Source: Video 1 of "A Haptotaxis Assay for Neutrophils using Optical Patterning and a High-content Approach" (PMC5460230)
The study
The authors film and automatically track human blood neutrophils migrating in the thin space between agarose and glass, comparing dissolved formyl peptide with peptide bound to the glass.

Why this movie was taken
It shows the classic under-agarose assay, with no surface-bound pattern. Neutrophils from healthy volunteers, stained with the DNA dye LDS751 (shown in grey), are seeded in a 2 mm well punched in the agarose; a side well 2 mm away holds the test solution. Left panel: formyl peptide in solution (fMLF in the legend; the methods give fNLFNTK/FITC, 200 nM). Right panel: vehicle. Epifluorescence, 10x objective, 37 °C, cropped to about a quarter of the field. Coloured lines are not explained in the legend; they are presumably the automated cell tracks. The wells are not labelled in the frames. Clock in hh:mm, 00:00 to 00:33; typical imaging interval 5 s; playback 30 frames/s. Scale bar 100 µm.

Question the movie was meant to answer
How do neutrophils move under agarose when the side well contains soluble formyl peptide, compared with vehicle?

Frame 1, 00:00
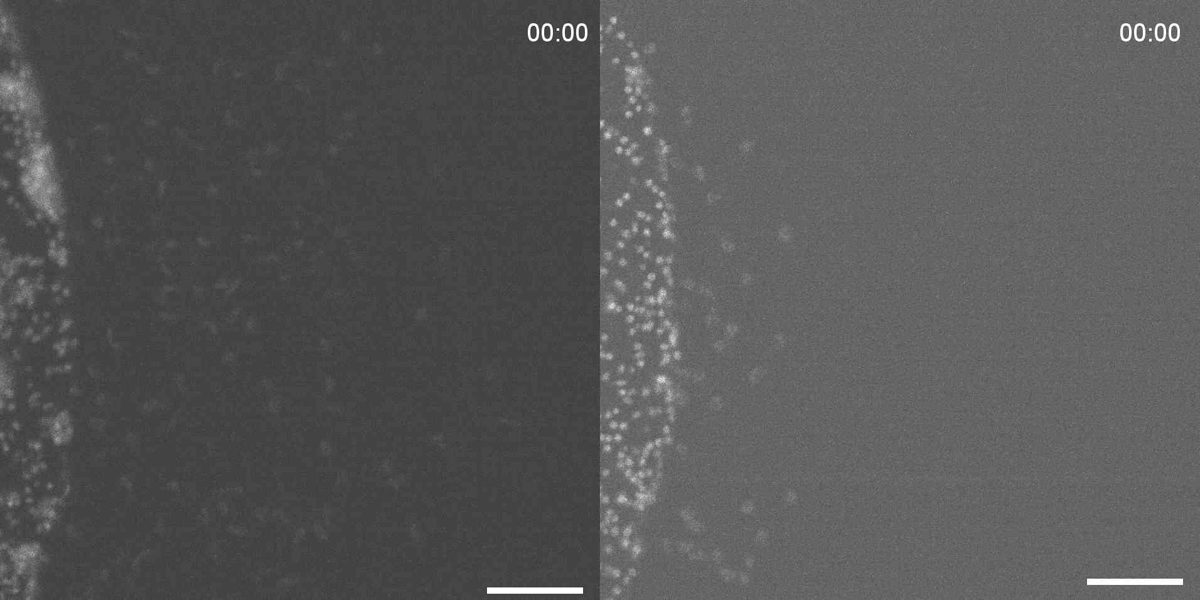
Human neutrophils are leaving their loading well and crawling into the thin gap between agarose and glass, and by clock zero this is already under way. Neutrophils sense formyl peptides, a sign of bacteria or damaged mitochondria, mainly through the receptor FPR1. From other work, its Gi signalling drives PI3K and Rac to build a branched-actin front, while RhoA and myosin II contract the rear. Squeezed between two surfaces, the cells can crawl with little adhesion. Peptide diffusing from the side well should form a gradient, so the test is whether it recruits more cells and steers them, beyond the random movement expected with vehicle.

The bright, crowded, partly clumped nuclei mark the loading well's edge. Beyond it on the peptide side, many faint cells are scattered up to roughly 400 µm out, whereas with vehicle a few dozen lie within about 130 µm. This suggests that peptide had already promoted exit before filming, though cell loading and start time could also contribute. The migrated cells are probably dimmer because confinement flattens them, or because they sit at a different focus. LDS751 mainly shows nuclei, leaving fronts and tails unseen, and one frame cannot show speed or direction.

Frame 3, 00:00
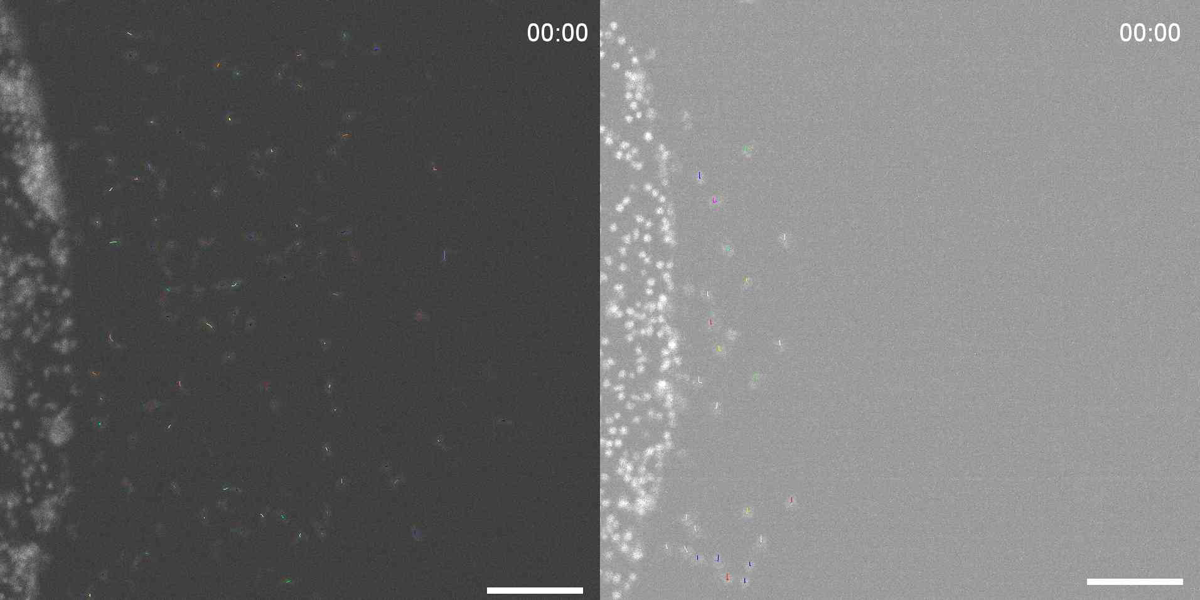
The neutrophils have had only seconds to move, too little for either population to redistribute. In the peptide assay, the emigrated cells already carry short tracks pointing along, across and away from the well's edge, with no shared heading yet. Some of these steps probably reflect real crawling, since nuclei still in the well hold their places. The longest, approaching 10 µm, would be very fast for a neutrophil over the eight seconds or so since the first frame, so tracking error on these faint nuclei probably contributes.

The vehicle cells give no evidence of migration here: their tracks are nearly all short and parallel to the well's edge, and nuclei packed inside the well shift the same way, by about 5 µm, so this is stage or image displacement. The brightening of the field and nuclei is likewise not cellular. The difference in recruitment noted earlier persists, but whether peptide steers the cells needs longer paths.

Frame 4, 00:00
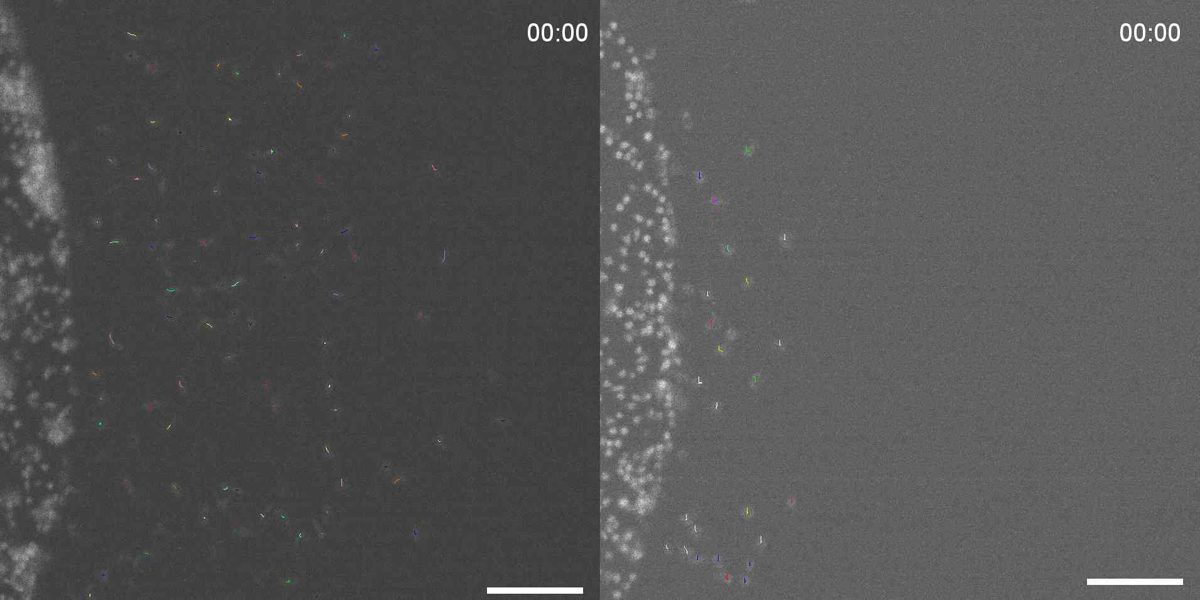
The peptide-exposed neutrophils are still taking individual steps, with no common heading yet. Several paths have lengthened slightly along their earlier line, including a pair midway down the emigrated group and one near its top, as expected if each cell already has a set front and rear. From other work, Rac-driven actin at the front and myosin II at the rear reinforce each other, so a cell holds its course for tens of seconds even without guidance. Other tracks on these faint nuclei are only starting or have dropped out, so persistence can be judged in just some cells.

The vehicle neutrophils remain essentially in place: their nuclei keep their positions, and the small sideways kinks added to their tracks are within position error. This supports the earlier reading that their first shared step was image displacement. These cells may be unpolarised or simply resting; seconds of footage cannot tell.

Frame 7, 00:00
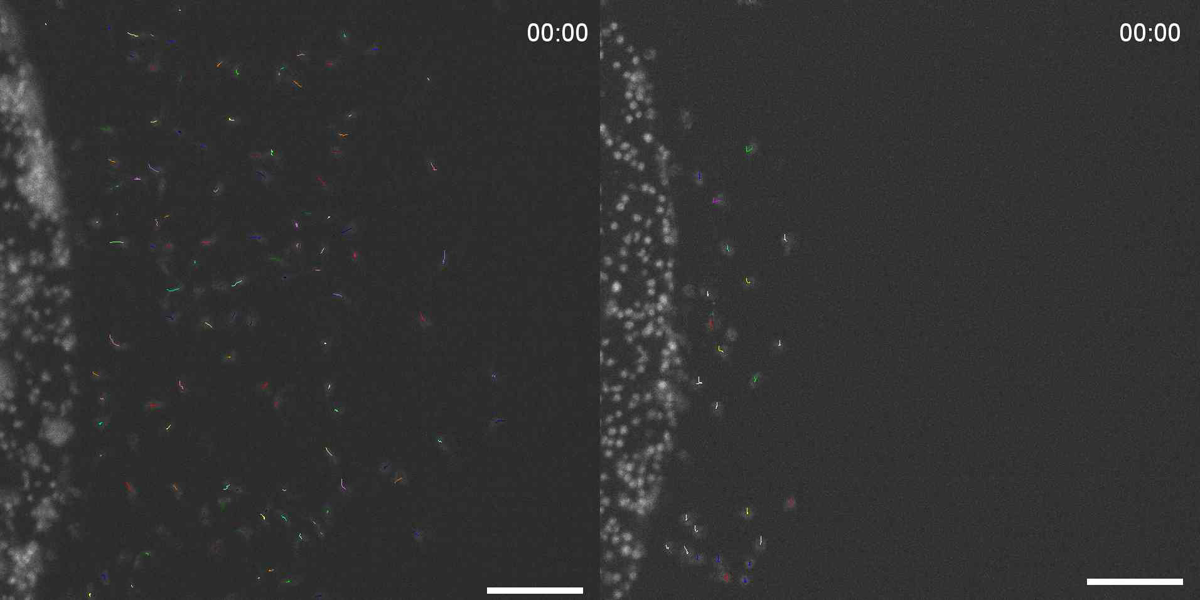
The peptide-exposed neutrophils keep crawling as individuals, but their moves already lean away from the well. Of the cells displaced more than about 5 µm since the start, roughly four in five have gone outward, while the rest run along the edge or back. Several paths have become bent. In other work, polarised neutrophils often turn by steering their existing front rather than building a new one (PMC8595366). That may be happening here, but the nuclear dye shows no protrusions, and a nucleus shifting within the cell could give a similar small bend. The lean could reflect FPR1 biasing the front, or simply cells still running straight out of a crowded well.

The longest paths span about 10–15 µm in 24 s or so, fast but possible for neutrophils, although tracking error on faint nuclei may inflate them. More cells carry tracks, scattered throughout the field as the background dims, so this is probably better detection rather than a new wave leaving the well.

The vehicle neutrophils mostly shift by only a micrometre or two, too little to call migration or to show a heading.

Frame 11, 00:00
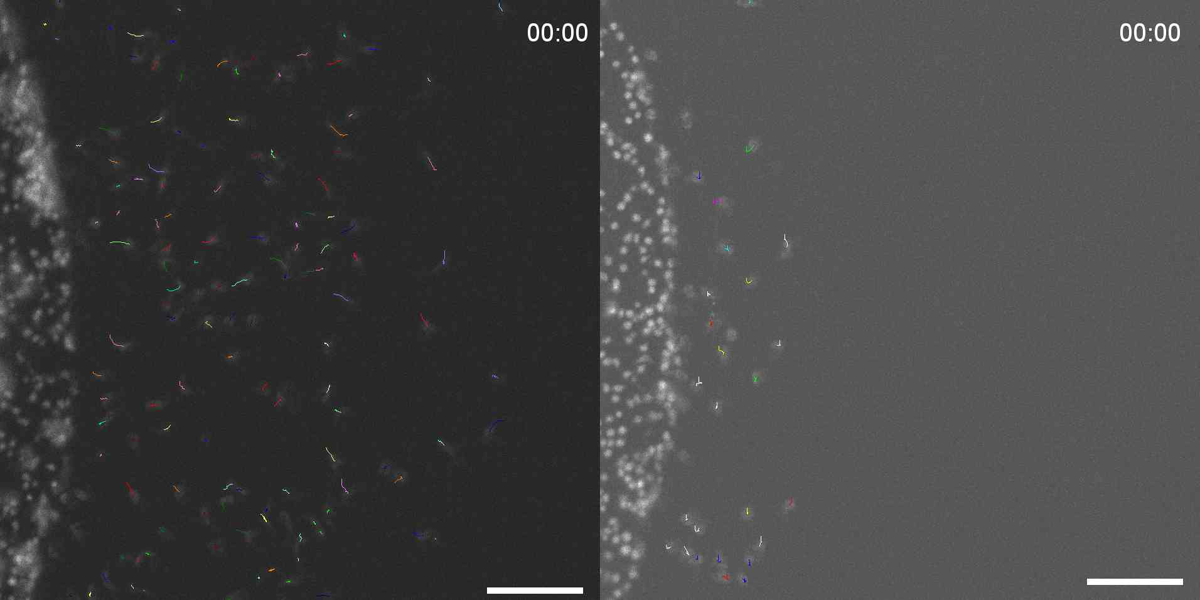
The peptide-exposed neutrophils are now showing persistence: many extend the paths they had already begun, as polarised cells would, and about four in five of the clearly displaced cells have moved away from the well. Neighbours under nearly the same peptide concentration can still take different headings: among the outer cells, some continue outward, others advance along the edge, and one runs partly back. So any FPR1 bias on the front is partial. Chemokinesis alone would raise motility without favouring outward moves, but persistent cells leaving a crowded well could also lean outward, so this is not yet proof of steering.

The longest paths reach about 20 µm in 40 s, close to 30 µm/min, which is at the fast end for neutrophils; the typical cell has covered about 8 µm.

Most vehicle neutrophils have shifted only about 5 µm, but one outer cell moves roughly 10 µm along the well's edge in this interval, with its nucleus at the path's leading end. A few unstimulated cells are therefore probably crawling, without a shared heading, and none visibly leaves the well.

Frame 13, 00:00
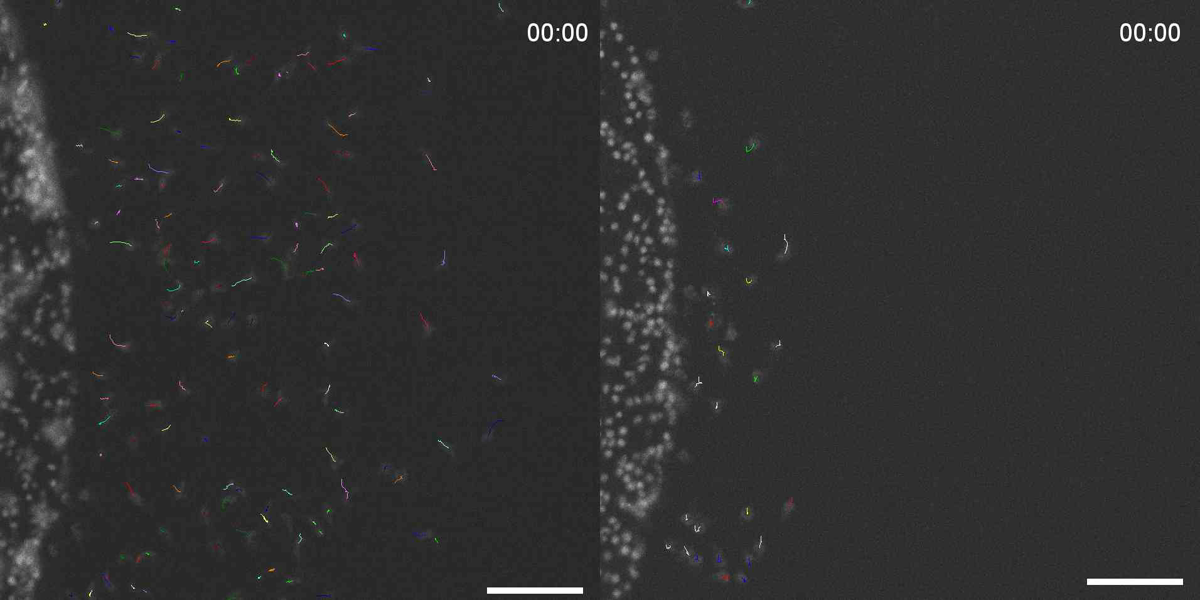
The peptide-exposed neutrophils keep crawling at about the same pace, each mostly holding its own course. Over these 8 s or so most gain only a micrometre or two, and those that move further go mainly away from the well. One mid-field cell straightens onto a line running obliquely outward, and another in the lower part of the group advances mainly along the well's edge. Among the outermost cells, some move further out, while one continues partly back toward the well. These steady paths fit cells with stable polarity whose fronts already lean outward; whether FPR1 holds them there by biasing turns cannot be told before more turns accumulate.

The vehicle neutrophils show no net advance over this short interval. Most tracks only jitter in place, and one outer cell's track lengthens by a few micrometres along the well's edge, close to tracking error. The well nuclei hold position, and the darker background reflects image brightness, not loss of dye from the cells.

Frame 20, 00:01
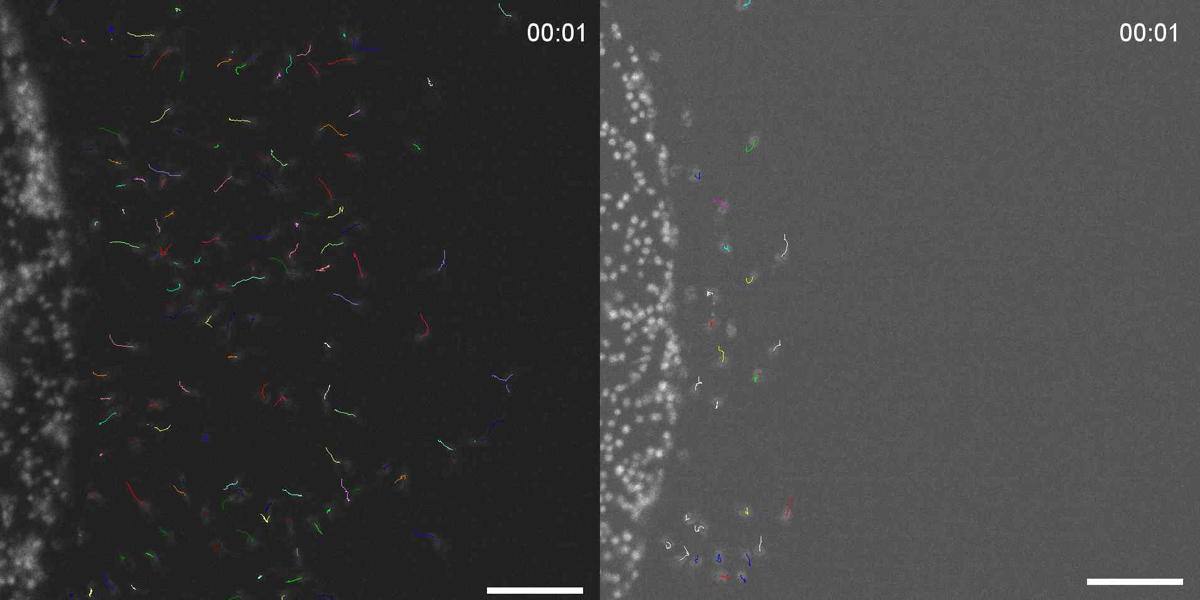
The peptide-exposed neutrophils sustain their crawling past the first minute and keep leaning outward: about 85% of the cells that clearly move in this interval go away from the well, at a typical 13–14 µm/min. The longest paths now span about 30 µm, and several mid-field cells hold nearly straight courses, one along the well's edge and another in the lower group obliquely outward. Such persistence fits stable Rac-driven fronts and myosin-contracted rears. Beside one outermost cell a second, short track has appeared and gives it a forked look, but its nucleus simply continues outward. With frames about 4 s apart, the fastest cells make roughly 25 µm/min, plausible for neutrophils.

Vehicle neutrophils crawl too, but at about half that pace and with no outward preference. More than half shift by over 3 µm in this interval, at a typical 7 µm/min. At least two outer cells, beyond the shared early shift, have moved about 10–15 µm mainly along the well's edge, their nuclei at the paths' leading ends. Peptide therefore increases and orients motility rather than being strictly required for it.

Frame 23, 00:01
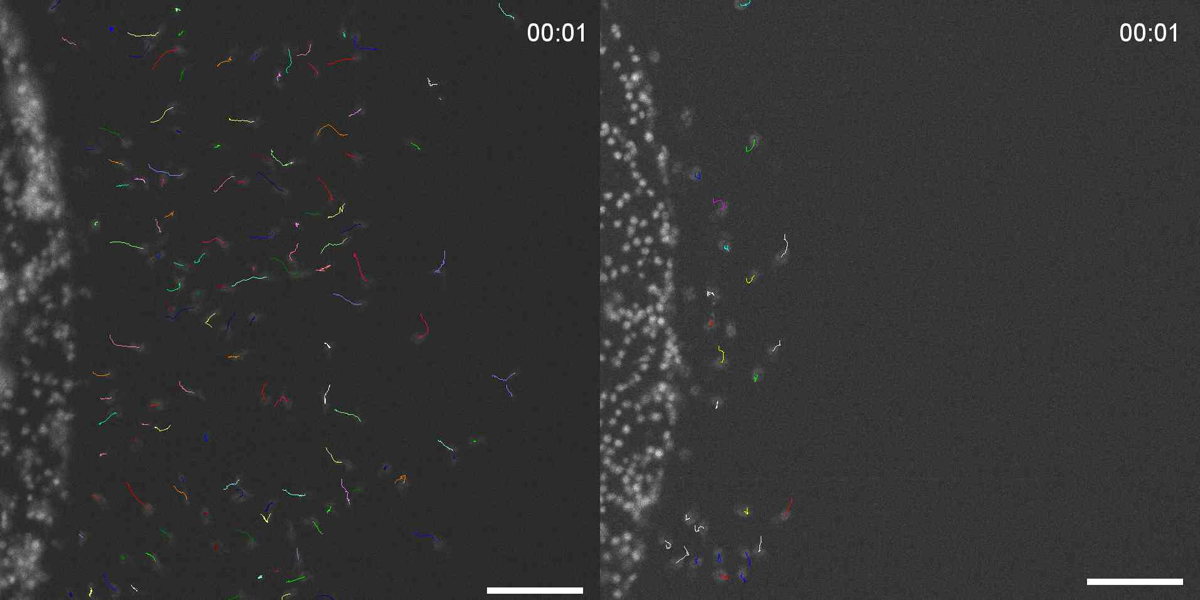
The peptide-exposed neutrophils continue crawling in small steps, still mostly away from the well. Over about 12 s most paths gain only a few micrometres, about what cells at the earlier speed would cover, and the larger steps are overwhelmingly outward. One cell just outside the loading well moves further away from it, and a mid-field cell in the lower half extends its oblique outward course, while others barely advance. Such uneven progress probably reflects cells alternating between protrusion and brief stalls as actin fronts reorganise, though only nuclei are visible. One track among the outermost cells disappears, and a short one is visible nearby, more likely a broken track on a faint nucleus than a cell leaving the gap.

The vehicle neutrophils make almost no resolvable progress here, with a typical shift of about a micrometre. The outer cell described as drifting along the well's edge gains no measurable path, so it has paused or moves too slowly to resolve. For cells this slow a pause of a few seconds says little, and it does not undo the earlier evidence of crawling without peptide.

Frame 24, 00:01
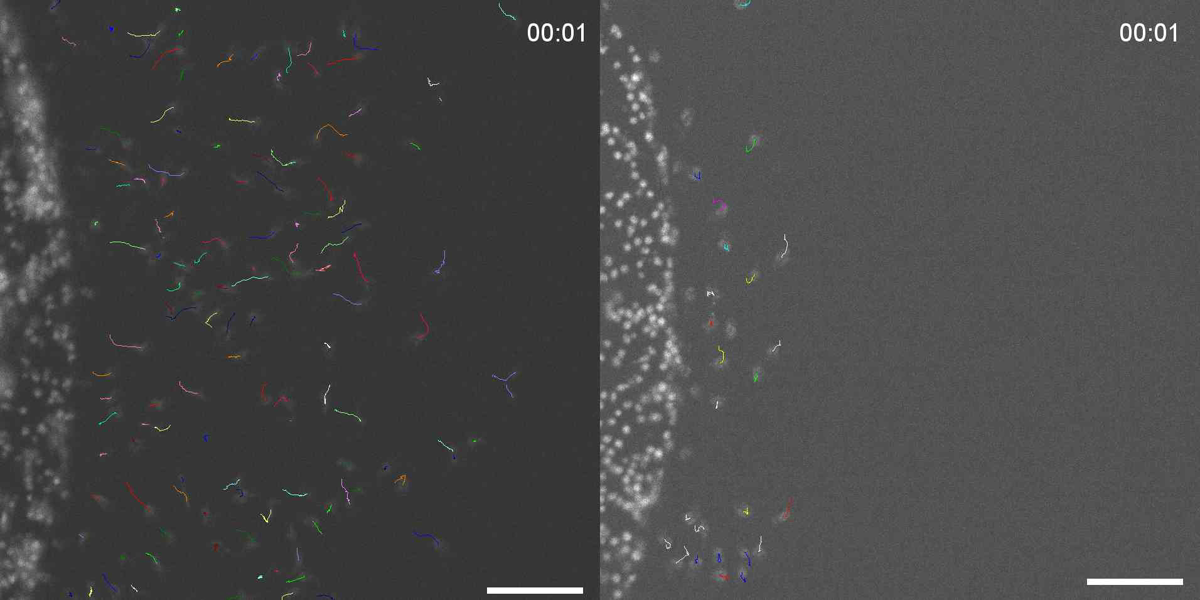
The peptide-exposed neutrophils continue crawling, but in this interval of about 4 s a typical cell gains only a micrometre, so headings cannot be judged from it. One of the outer cells adds a small step that turns its path back toward the well, while most mid-field paths keep the courses they already had. This fits persistent polarity with slow turning: a cell's established front keeps it on course for far longer than a few seconds. Short tracks that appear or drop out near faint nuclei more likely reflect detection than arrivals or departures.

The vehicle neutrophils show no resolvable migration. The outer cell that drifted earlier again adds no path, and its nucleus stays at the end of its track, so a pause is more likely than lost tracking. Nuclei at the well's edge also stay put. The sudden brightening of the whole vehicle field is an image-intensity change, not a cell response.

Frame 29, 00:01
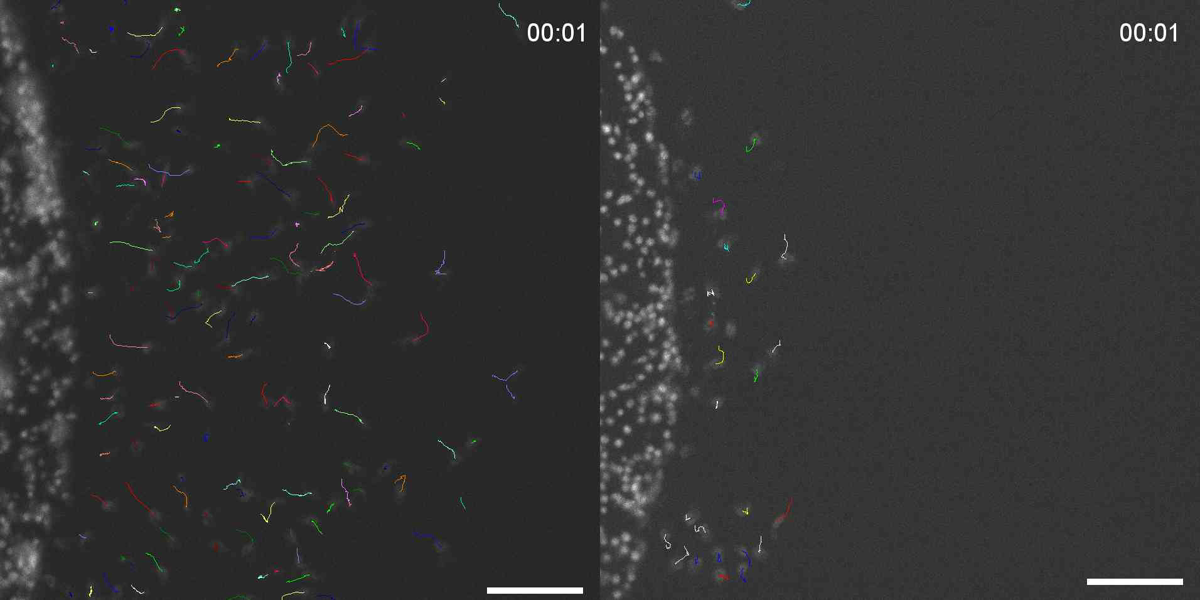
The peptide-exposed neutrophils now show a clear outward bias. About four in five of the cells that move appreciably in these 20 s go away from the well, and since the start nearly all well-tracked cells have ended up further out, typically by a path of about 20 µm. Cells nearest the loading well share in this: three or four paths just outside the edge gain about 5–8 µm outward. Most advancing cells extend existing courses rather than making new turns, again fitting a stable front and rear. Spreading from a crowded source could contribute, but the vehicle cells beside an equally crowded well show no such bias, which favours FPR1 orienting the fronts. The replaced track fragments among the outermost cells probably mark lost detection.

Vehicle neutrophils crawl slowly and in mixed directions. One outer cell in the lower cluster clearly does so: its nucleus moves with the path's leading end, adding about 8 µm obliquely back toward the well. Over nearly two minutes a typical vehicle cell has shifted about 12 µm, about half the peptide value. Handling, serum or confinement may supply enough basal Rac and myosin activity for this undirected movement.

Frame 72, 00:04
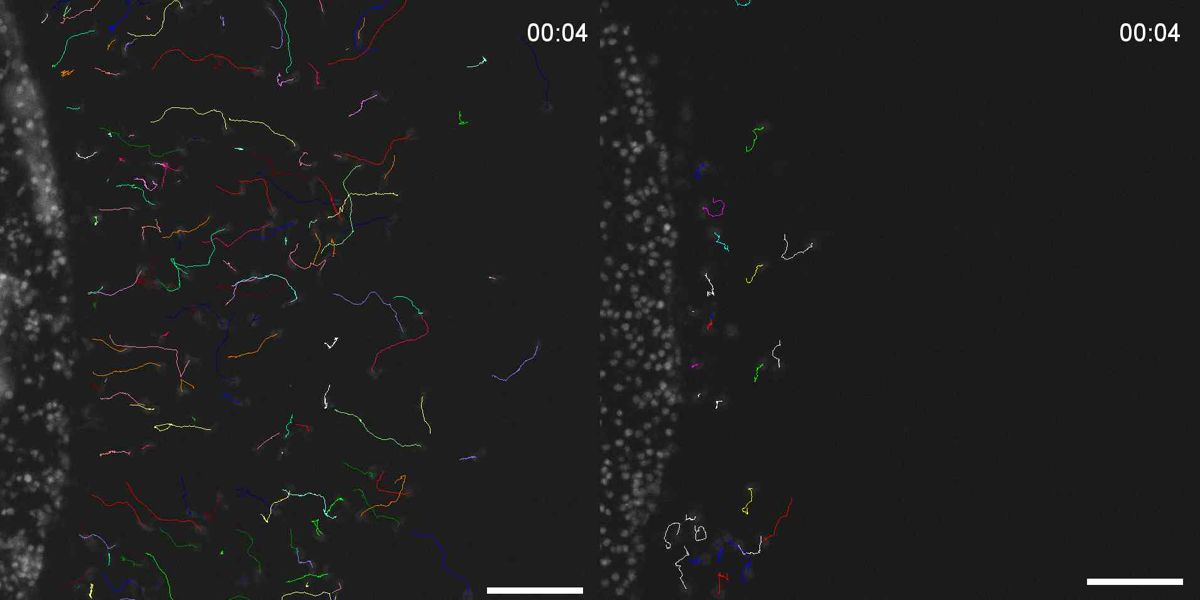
The peptide-exposed neutrophils turn their outward bias into long runs. Of the cells tracked with a net move above about 15 µm since the start, nearly nine in ten have gone away from the well. Several have fairly straight net paths of 70–95 µm in under five minutes, mostly 15–19 µm/min with the fastest near 25; a typical moving cell makes about 13 µm/min. Cells far from the well lean outward as well as those just leaving it, which fits FPR1 biasing the Rac-driven fronts across the field better than crowding at the edge alone. Guidance is incomplete: one outer cell runs steadily back toward the well and others travel along its edge. Persistence after leaving the well could also contribute.

The vehicle neutrophils crawl at about half that speed, mostly in small hooks and loops, clearest in the lower cluster, that stay near their starting points. One cell's path reaches about 50 µm, heading partly back toward the well. Without peptide, basal motility therefore yields almost no net outward movement; the nuclei's dimming follows image brightness.

